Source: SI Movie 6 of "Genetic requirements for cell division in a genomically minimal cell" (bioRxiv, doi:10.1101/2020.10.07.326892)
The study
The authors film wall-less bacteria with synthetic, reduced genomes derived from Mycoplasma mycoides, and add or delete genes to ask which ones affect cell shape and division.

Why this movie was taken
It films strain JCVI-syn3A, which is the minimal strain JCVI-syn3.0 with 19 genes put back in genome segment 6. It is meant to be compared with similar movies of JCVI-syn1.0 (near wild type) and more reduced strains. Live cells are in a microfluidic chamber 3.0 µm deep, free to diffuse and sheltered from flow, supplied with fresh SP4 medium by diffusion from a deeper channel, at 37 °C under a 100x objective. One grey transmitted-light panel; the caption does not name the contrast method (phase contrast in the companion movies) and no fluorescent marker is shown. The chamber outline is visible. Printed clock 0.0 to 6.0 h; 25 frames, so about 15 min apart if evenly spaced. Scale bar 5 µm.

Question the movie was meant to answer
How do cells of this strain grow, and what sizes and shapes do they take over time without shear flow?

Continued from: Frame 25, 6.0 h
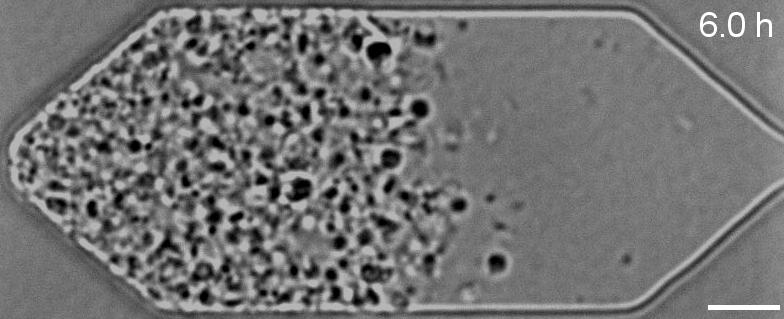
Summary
JCVI-syn3A cells have no wall, so their form depends on membrane supply, cell volume and the proteins that bend or constrict membrane. At 0.0 h, small cells and a few of 1.5–1.8 µm occupy the closed end loosely. By 6.0 h a packed crowd reaches about 10–12 µm farther into the chamber; the densely packed area has grown about 2.5-fold and the dark bodies that can be resolved have about doubled. This indicates net growth and probably division in many cells, since most stay submicron. It is less than the three doublings expected, but overlap in depth and escape make it an undercount, so no doubling time follows, and no complete division was seen. The edge loosens and compacts from frame to frame on top of a steady advance. Gaps open and close until about 3 h and show no outline, so my early idea of a large transparent vesicle lost support. Enlarged cells recur throughout; one, followed with some uncertainty from about 1.5 to 5.0 h, measured 1.4–1.5 µm at first and 1.6–1.8 µm from 2.8 h, perhaps growing slowly, and did not visibly split.

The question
This movie answers it partly. Without shear, syn3A proliferates mainly as submicron, round or oval cells, shown by the denser, farther-reaching crowd at 2.5, 4.8 and 6.0 h compared with 0.0 h. A minority are round, lobed or crescent-like and about 1.5–2 µm wide (2.5, 4.8 and 6.0 h); thin filaments are few and only suggested (4.5 and 5.5 h). Large cells are present from the start, with no clear trend toward uniform size or runaway enlargement. Against the companion movies syn3A lies in between: syn1.0 shows no round bodies above about 1.5 µm, while syn3.0 shows many of several micrometres plus filaments. Bulk culture elsewhere reports consistent spheres of about 0.4 µm for syn3A [PMC6609329]. The movie does not show how individual cells grow or divide: frames 15 min apart lose lineages, and crowding confuses cells with clusters. It cannot say which of the 19 genes matter.

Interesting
1. Cells stay at the closed end although free submicron cells should disperse within minutes. The syn1.0, syn3.0 and RGD6 movies show the same, syn1.0 even with cells well separated, so a property of the chamber, such as slow drift of medium toward the closed end, is more likely than adhesion special to syn3A. Once crowded, neighbours probably cage cells: the followed large cell mostly moved 1 µm or less per 15 min. I am confident of retention, unsure of cause. Inert beads of cell size in the same chamber and faster imaging would test this.

2. Some large cells pair a dark cap or crescent with a bright or pale part (2.5 and 6.0 h). Internal vesicles may displace cytoplasm, perhaps because membrane growth and division are poorly matched. Confidence is low to moderate: in syn3.0, large bodies with pale, mottled centres are filled with cytoplasmic mCherry, and focus and touching cells can mimic a vacuole. Membrane dye with cytoplasmic fluorescence in z-stacks, or cryo-electron tomography, would decide.

3. The clearest large cells lie near the closed tip at 0.0 h but mostly at or near the front at 6.0 h. They may be displaced there, or grow larger where nutrients probably arrive. However, the dense syn1.0 crowd also looks finer-grained toward its tip although its cells are submicron, so overlap in depth may hide large cells there. Three-dimensional size maps under altered nutrient supply would test it.

